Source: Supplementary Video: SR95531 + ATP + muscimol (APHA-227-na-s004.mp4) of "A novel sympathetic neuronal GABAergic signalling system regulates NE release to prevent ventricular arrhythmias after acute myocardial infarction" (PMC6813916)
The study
The authors ask whether a GABA signalling system in the rat superior cervical ganglion (SCG), a sympathetic ganglion that innervates the heart, has a role in sympathetic activity and ventricular arrhythmias after myocardial infarction.

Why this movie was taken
It is one of a set of drug-treatment movies of SCG neurons isolated from foetal rats and imaged on day 7 of culture. The cells are loaded with the calcium dye Fura-Red AM (red, excited at 488 nm, collected at 625-725 nm); the signal is inverse, so brighter red means lower intracellular calcium. The drugs are ATP (used as a P2X7 receptor agonist), muscimol (GABA-A receptor agonist) and SR95531 (GABA-A receptor antagonist). The opening frame is a transmitted-light view labelled SR95531 10uM; a later fluorescence view is labelled SR95531, muscimol and ATP, each 10uM (the methods give 1 µM for SR95531). Pictures were taken every 1 min and results are reported at 0 and 20 min; no clock or scale bar is seen in the two frames checked. The corner logo is from the video-making software.

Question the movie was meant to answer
Does intracellular calcium in these neurons change over time when all three drugs are present, and if so in which direction and in which cells?

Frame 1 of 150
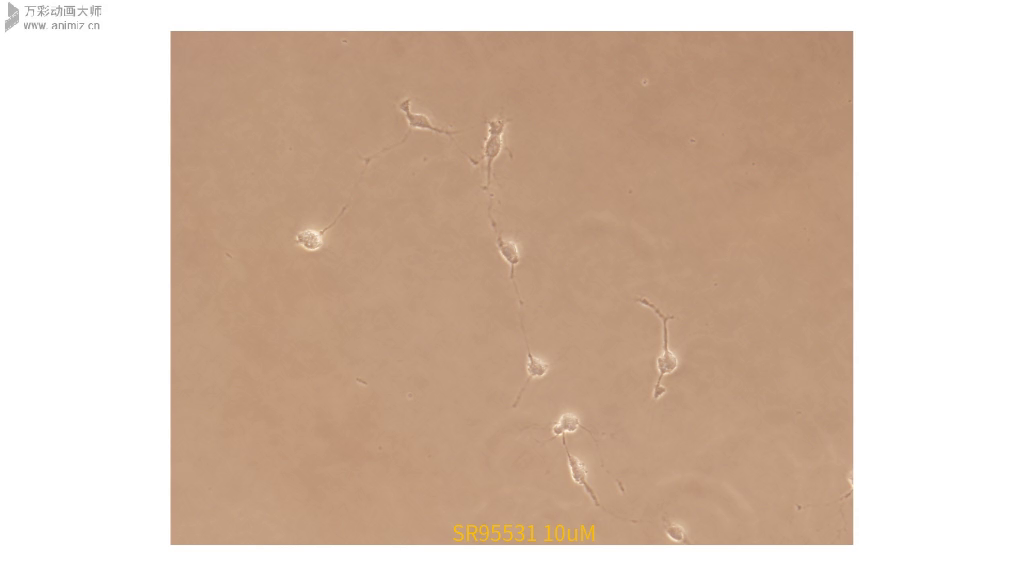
These are sympathetic neurons from foetal rat superior cervical ganglion, removed from their preganglionic input and cardiac targets and now regrowing processes in culture. Their resting calcium is kept low by pumps and intracellular stores. Muscimol opens GABA-A chloride channels; sympathetic neurons often hold high internal chloride, so in other work this depolarises them and can let calcium in through voltage-gated channels. ATP opens P2X cation channels, which admit calcium directly. P2X7 usually needs far more than 10 µM ATP, so more sensitive P2X or P2Y receptors could contribute. SR95531 competes for the GABA site on GABA-A receptors, so with all three drugs present the experiment asks what calcium response remains when muscimol's action is opposed.

At this point only SR95531 is labelled. About ten sparse cells have refractile, well-defined bodies, which suggests they are largely intact. Most extend one or two thin neurites, and several form a loose chain whose processes reach toward neighbours, though contact does not prove synapses. The slender bipolar cells could be young neurons or glia; shape alone cannot decide. Transmitted light shows structure, not Fura-Red, so resting calcium is still unknown.

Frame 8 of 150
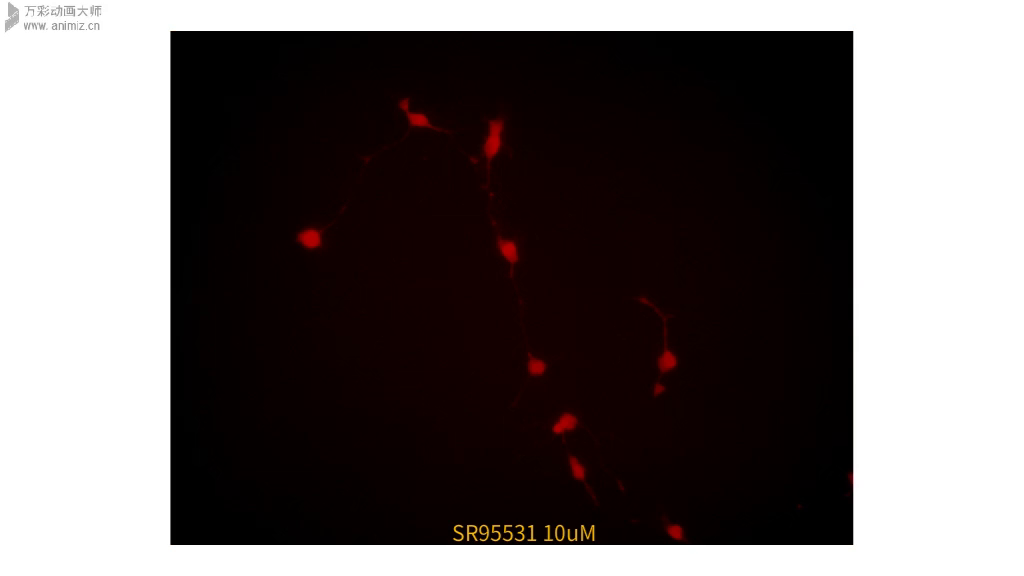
The neurons now show their Fura-Red, giving a starting point with only SR95531 labelled. Every cell body seen in transmitted light retains dye, in the same place and with the same outline. Intracellular esterases must therefore have cleaved the AM ester, and the membranes are intact enough to hold the charged product. The slender bipolar cells load as well, so dye uptake does not settle whether they are neurons or glia.

The strong somatic signal fits low resting calcium, since calcium binding dims Fura-Red at this excitation. Intensity at one wavelength also depends on dye load and cell thickness, however, so only later change within each cell can be read as a calcium response. Neurites are probably faint because they hold little cytoplasm, and their brighter swellings and tips hold more.

SR95531 would block any tonic GABA-A activity, but without a fluorescence frame before the drug, its own effect cannot be judged.

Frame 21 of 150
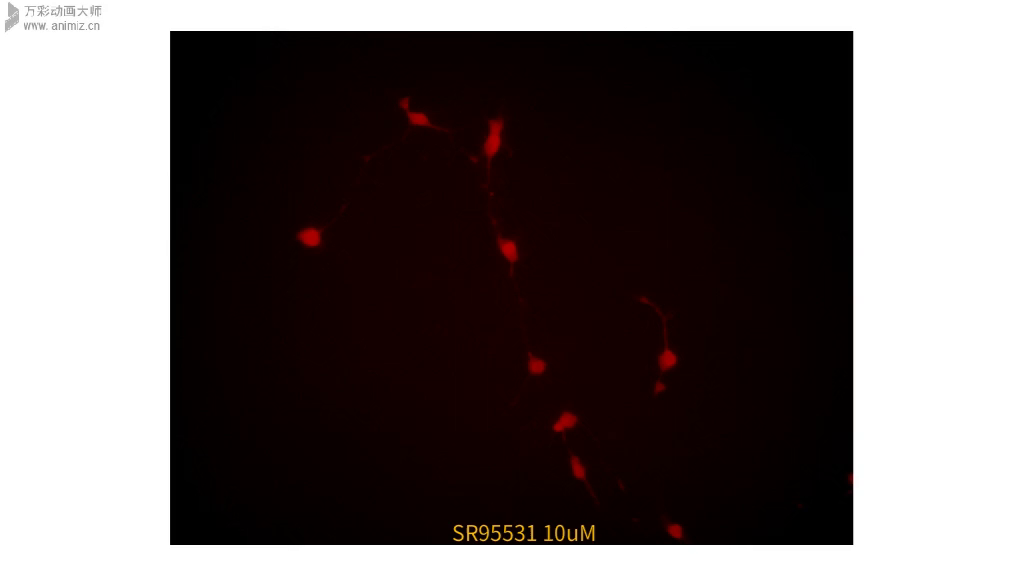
The neurons are holding their calcium steady under SR95531. Fura-Red stays about equally strong in every cell body, including the isolated neuron at the end of the long neurite and the slender bipolar cells, and no cell dims or brightens on its own. Channel leak and extrusion by pumps and exchangers are therefore probably in balance. The steady signal also argues against substantial dye leak or bleaching so far, which helps when later changes are judged.

If GABA-A receptors had been tonically active and strongly shaping resting calcium, blocking them might have produced a slow drift, and none is visible. Without a frame before the drug, though, an effect already complete would be missed, and pictures a minute apart could miss brief transients. The finest neurites look slightly fainter, but their signal is too weak to read this as a calcium rise. The cells keep their shape and connections.

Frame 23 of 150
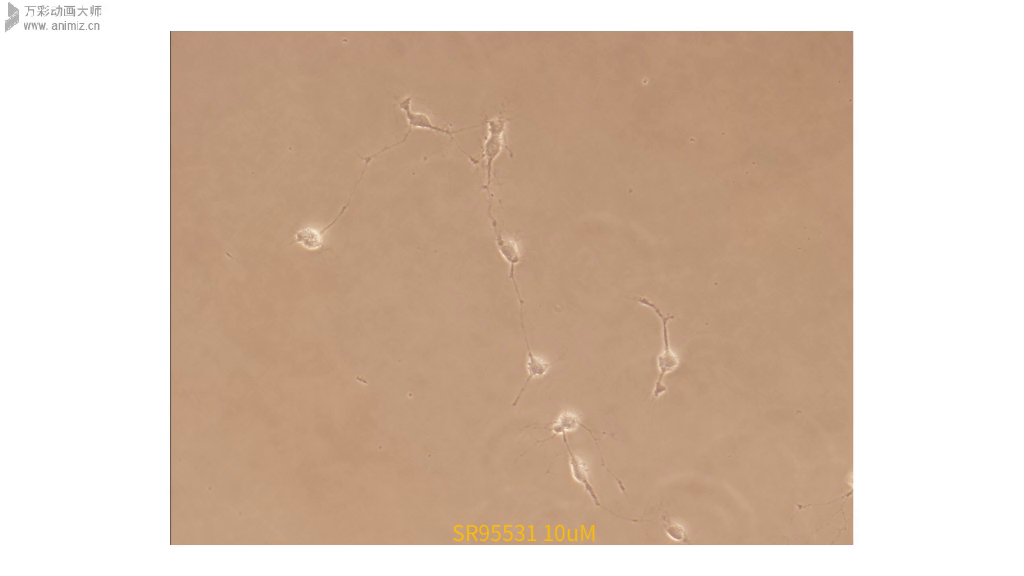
The neurons show no structural response to SR95531: the cell bodies stay refractile, with no visible swelling, blebbing or detachment, and their processes remain in place. The view has returned to transmitted light, so the missing Fura-Red signal says nothing about calcium, and this frame neither extends nor weakens the steady fluorescence seen before.

It does help explain the faint neurites. The process running from the isolated neuron toward its neighbours is continuous here, and the neuron above the slender bipolar cell sends out several fine branches that Fura-Red barely showed. The neurites are therefore intact, and their weak signal probably reflects their small volume of dye-filled cytoplasm. A local calcium difference cannot be excluded, and any response confined to the finest branches could be missed.

This is a newly taken view, not the opening one repeated: the whole culture has drifted slightly and its fine detail differs, so the preserved shapes are real evidence of stability across the SR95531 step. A fine process between the upper bipolar cell and the neuron beside it is clearer than at the start. Several other thin processes sharpen with it, so a change of focus is likelier than outgrowth in so short a time.

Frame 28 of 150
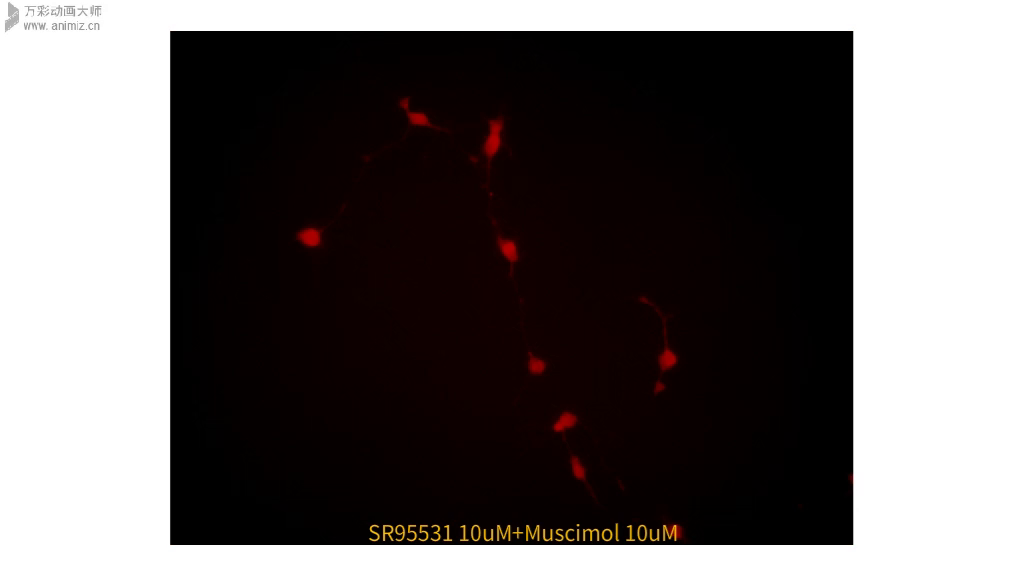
The neurons enter the muscimol step with no obvious sustained calcium rise. Fura-Red remains strong in the cell bodies throughout the chain, in the isolated neuron and in the slender bipolar cells, whereas a large calcium load should dim it. With no clock, muscimol may only just have been added, so this is best treated as a starting point. Small shifts from the SR95531-only stage cannot be judged by eye.

Muscimol and SR95531 compete for the same site on GABA-A receptors. At 10 µM each, the higher-affinity antagonist should keep most receptors shut, so little chloride would leave and voltage-gated calcium channels would stay closed. At the 1 µM given in the methods, the block would be weaker. The steady signal therefore fits blockade, but few receptors, low internal chloride or a transient missed between pictures would look the same. Only muscimol alone could separate these. The cells remain attached and their processes remain in place.

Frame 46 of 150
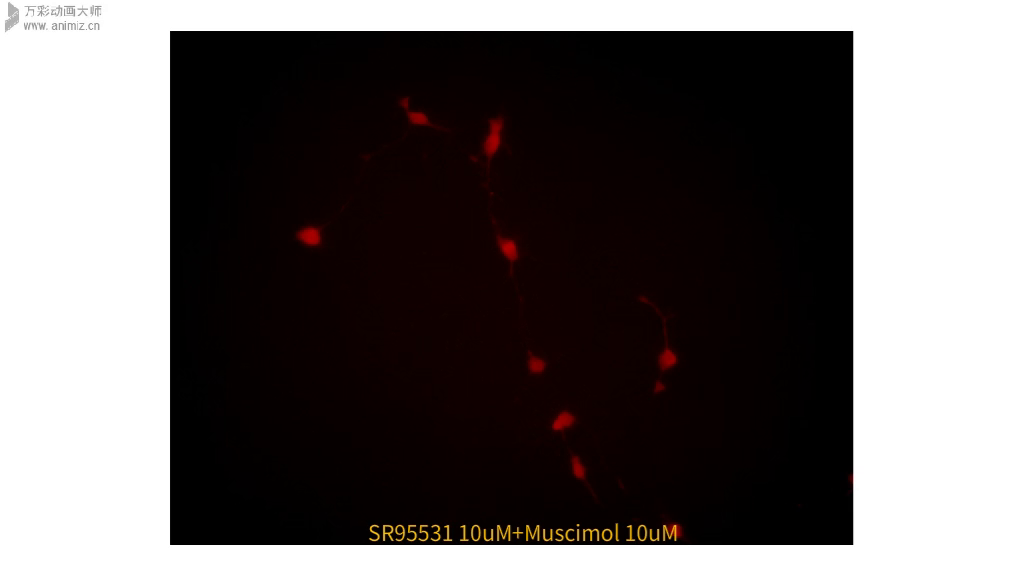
The neurons show only a slow, shared loss of Fura-Red through the muscimol step, the direction of a small calcium rise. Compared with soon after the muscimol label appeared, the cell bodies have lost about a tenth of their signal by now, over roughly seven pictures. The fall is present in the isolated neuron, both parts of the chain and the neuron with the curved neurite. The upper slender bipolar cell and the small round neuron of the lower chain lose most, and no cell drops abruptly.

A small calcium rise could cause this, but a gradual fall in every cell is also what bleaching or dye loss would give, and the fading of the long neurite to the isolated neuron has the same ambiguity.

The lack of a large rise fits SR95531 keeping GABA-A receptors shut, but it is not proof. In a companion dish given muscimol without SR95531, Fura-Red also fell by only about 5%, so muscimol may raise calcium little in these neurons even unopposed. Muscimol-bound receptors also desensitise, and neurons can clear a brief calcium load in under a minute, so an early transient could have been missed. Cell shapes and connections persist, giving no sign of calcium-driven injury before ATP.

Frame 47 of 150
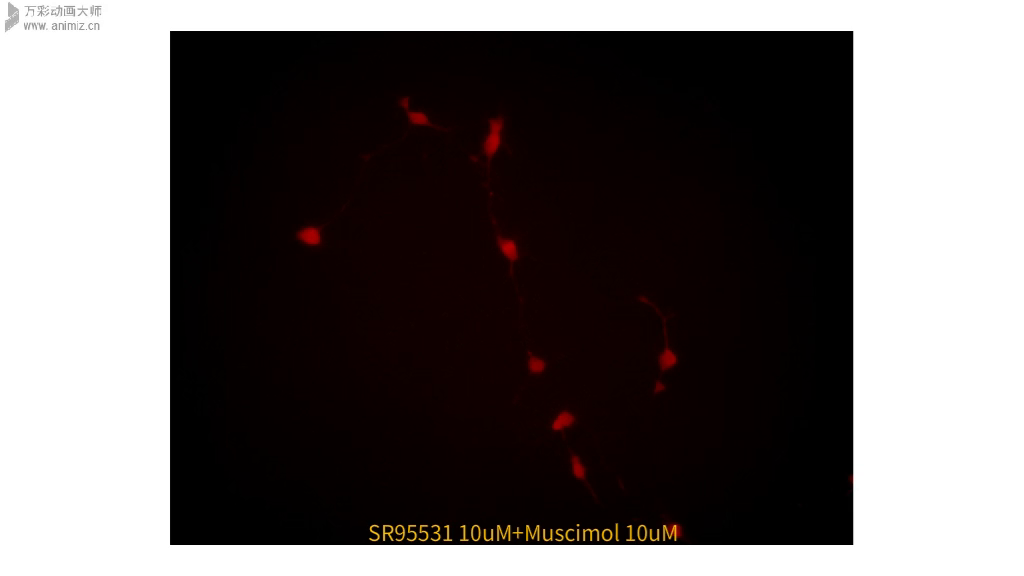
The neurons show no new calcium response here. Fura-Red keeps about the same strength in every cell body, including the small round neuron of the lower chain and the slender bipolar cells, so the slow loss of the muscimol step does not measurably advance over this short interval.

The long neurite to the isolated neuron is a little easier to follow again, as are the fine processes along the chain, while their parent cell bodies do not change. A real fall in neurite calcium could look like this, but such a small recovery in processes holding so little dye is more likely video compression. Single-step changes in the finest processes should therefore not be read as calcium signals.

This adds little to the case for GABA-A blockade, since the interval is short. The somatic level it leaves is the reference for ATP, but a reference that had already been drifting down slowly, so only a change faster than that drift, or different between cells, would point to ATP.

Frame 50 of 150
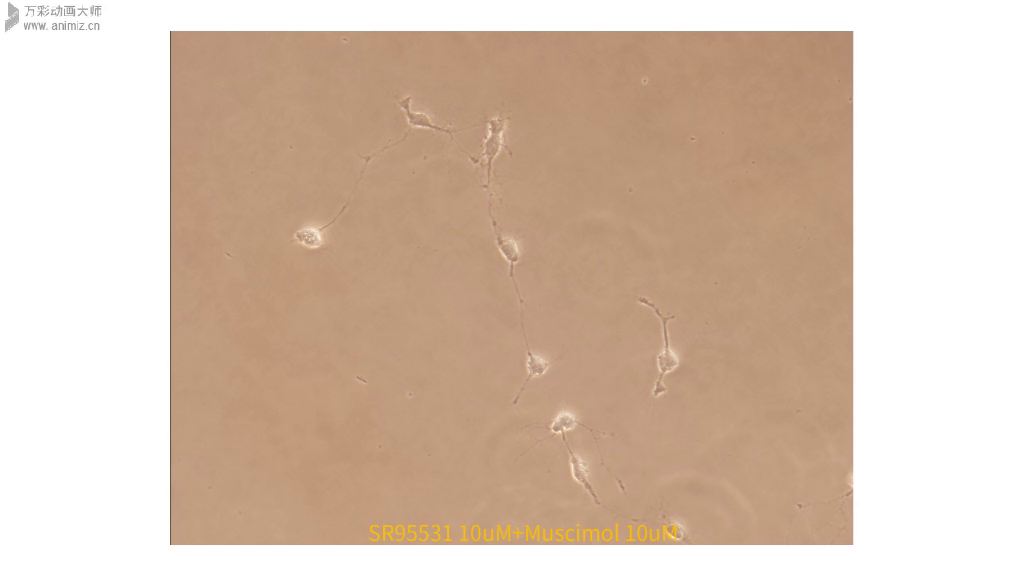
The neurons remain structurally intact with SR95531 and muscimol together. Their cell bodies stay refractile, and each lies where its Fura-Red signal was, with no visible swelling, blebbing or retraction. The cells that lost some Fura-Red during the muscimol step, including the small round neuron of the lower chain, look intact, so that dimming had no accompanying sign of membrane failure. This is a return to transmitted light, so it says nothing new about calcium.

Sustained chloride movement through open GABA-A receptors can draw water with it and change cell volume. This is a fresh view, taken after further slight drift of the culture, so the unchanged outlines fit little net chloride flux, as expected if SR95531 is blocking. Small volume changes would not show, however, and low receptor number would look the same.

The long neurite to the isolated neuron is continuous, so its faint Fura-Red does not mean it has broken or retracted. The round neuron above the lower slender bipolar cell extends a thin branch that leads toward a small elongated swelling, possibly a growth cone, which Fura-Red showed only faintly.

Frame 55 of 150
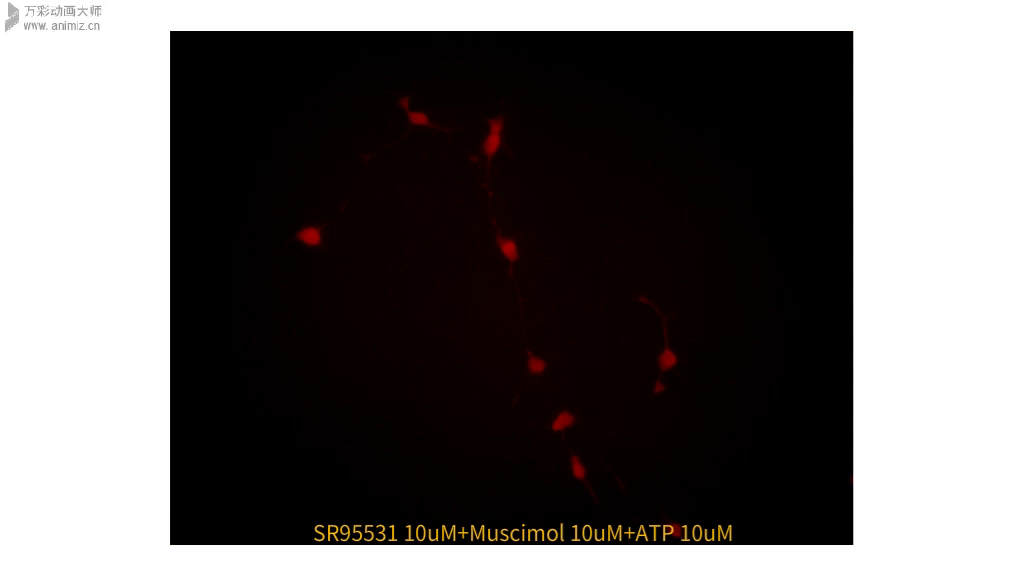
The neurons enter the ATP step with no sign of a large, sustained calcium load. Every cell body in the chain, the isolated neuron and the slender bipolar cells keep clear Fura-Red, which a strong rise should dim. They are all a little weaker than at the end of the muscimol step, by about a tenth, which continues the earlier drift and cannot yet be assigned to ATP. With no clock, ATP may have only just been added, so this is the reference for later change within each cell.

P2X channels open within milliseconds. In other work, rat sympathetic neurons respond to micromolar ATP largely through P2X2-containing receptors, while P2X7 is only weakly driven at 10 µM and needs far more for full activation (PMC10814008). SR95531 should not block either, so calcium entry remains possible even with GABA-A receptors shut. A brief rise, already cleared by pumps and exchangers or cut short by ectonucleotidases degrading ATP, could be missed.

The transmitted-light view shown with the ATP label is the muscimol-step picture held over under a new label. It therefore says nothing about cell structure after ATP, though it remains valid evidence for the muscimol step.

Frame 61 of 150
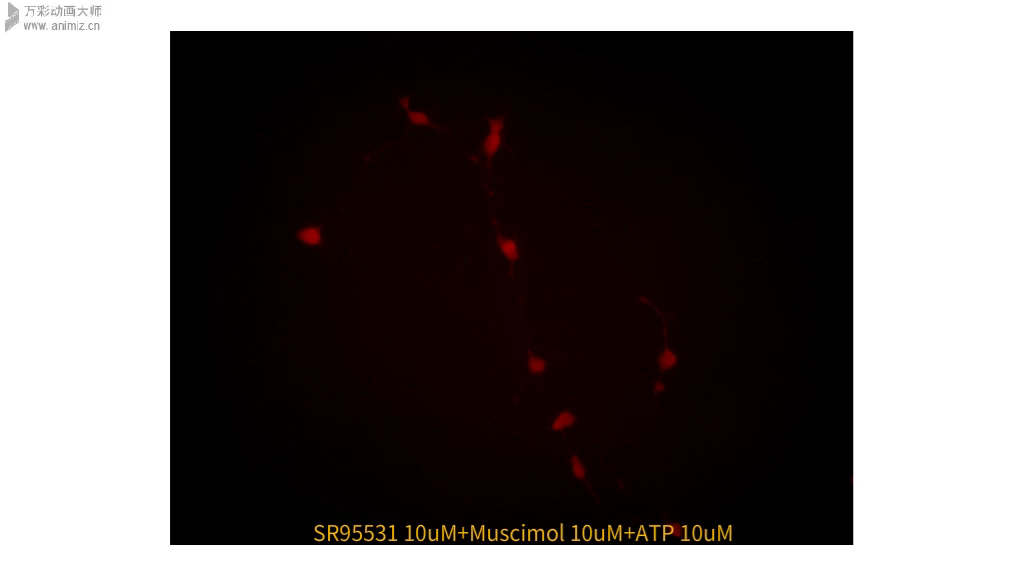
The neurons now lose Fura-Red clearly, the direction of a calcium rise, soon after ATP joins the other drugs. Every cell body dims, by about 13% on average over two or three pictures, several times faster than the drift in the muscimol step. The lower slender bipolar cell falls most, by nearly a quarter, and the neuron with the curved neurite by nearly a fifth, whereas the isolated neuron and the middle neuron lose only about 7%.

Calcium entering through P2X channels could produce this, with pumps and exchangers removing part of the load; P2Y-driven release from stores is another possible source. Uneven receptor expression could explain the differences between cells, and faster loss just after ATP is harder to explain by bleaching at a constant rate. However, the faint haze between cells strengthens slightly as the bodies dim, so dye leaving cells or a small focus shift could contribute, and one wavelength cannot separate them from calcium.

The cell bodies keep their outlines and much of their dye, arguing against wide P2X7-linked pores or membrane failure so far. Dimming that continues in the same cells would strengthen the calcium reading.

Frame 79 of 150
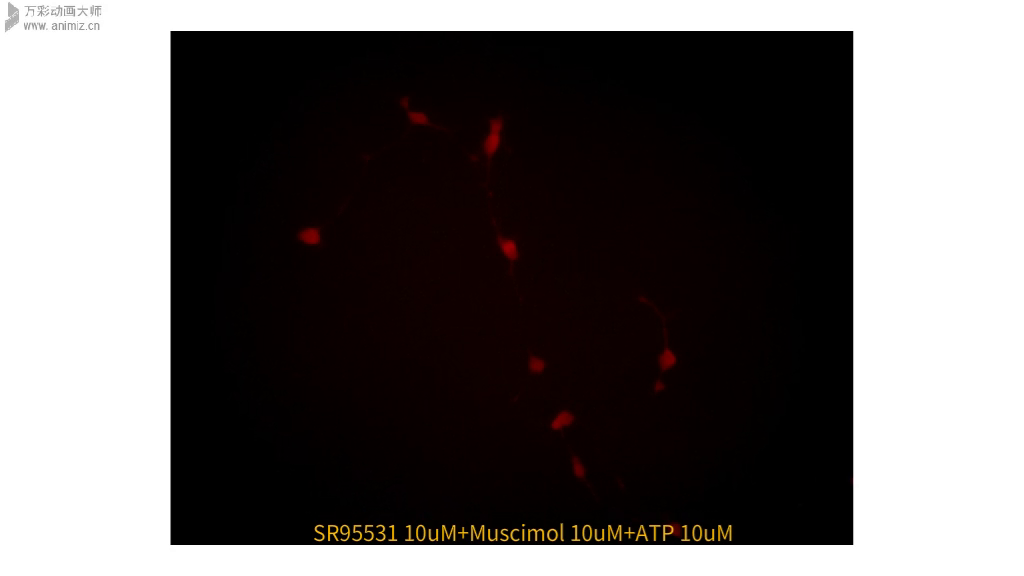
The neurons go on losing Fura-Red with ATP present, fitting a calcium rise that continues to build. The small round neuron of the lower chain, its slender bipolar cell and the isolated neuron each lose about a further fifth, while the two upper-chain neurons end close to where they began after a brief dip. Averaged over the cells, the signal is now a little under two thirds of its value at the start of the movie.

No cell shows an abrupt, lasting fall of the kind a sudden large load would give. A maintained P2X leak that outpaces pumps and exchangers, with receptor number or calcium clearance varying between cells, could produce this uneven decline. I earlier said that continued dimming would strengthen the calcium reading. Bleaching would also continue, but it should not spare the upper-chain neurons, so the difference between cells is the stronger hint. The haze between cells does not keep building and is if anything weaker, so it gives no support to dye escaping into the medium.

The link between the middle neuron and the small round one comes and goes, so it is not evidence of a local response. Cell outlines persist, with no sign of sudden membrane failure.

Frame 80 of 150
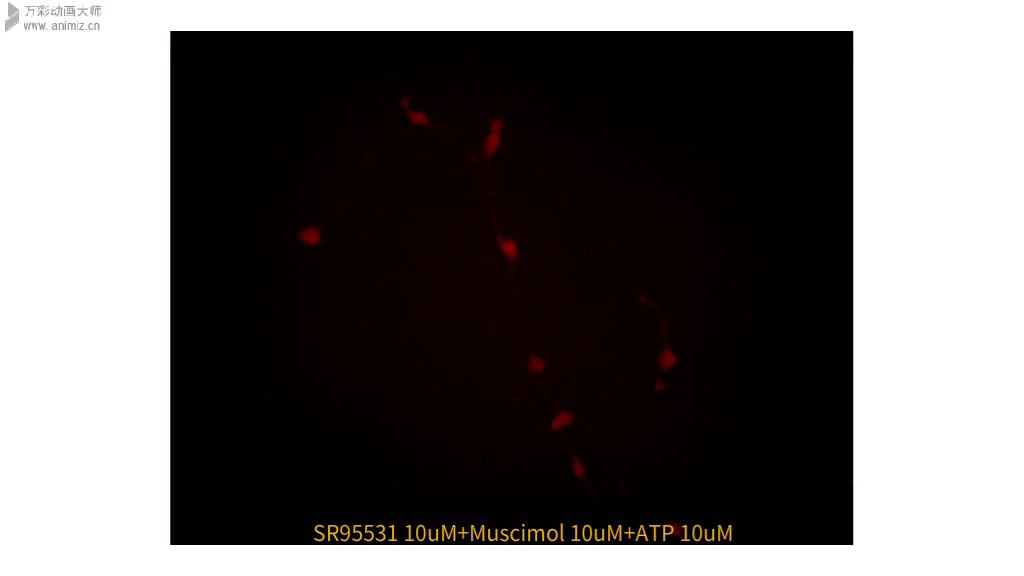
The neurons lose Fura-Red together in a single step, by about a tenth on average. The top of the upper chain and the isolated neuron fall most, by 15-20%, the middle neuron, the neuron with the curved neurite and the larger lower-chain neuron by slightly less, and the small round neuron and the lower slender bipolar cell, which had already dimmed, hardly at all.

The direction is that of a calcium rise, and the spared cells are those that had already lost most, as if they were closer to a new level. But a fall in so many separate cells from one picture to the next is too well timed for independent P2X or P2Y responses. It also gives back a small shared rise just before it, so part of it is probably a change of focus, exposure or video compression. The lower level has to last before it can be counted as calcium.

The finest processes, including the long neurite to the isolated neuron, become harder to follow. They hold little dye and have faded and returned before, so this is not evidence of local calcium entry or retraction. The cell bodies keep their outlines and visible dye, so nothing here suggests that ATP has opened large, dye-permeable pores.

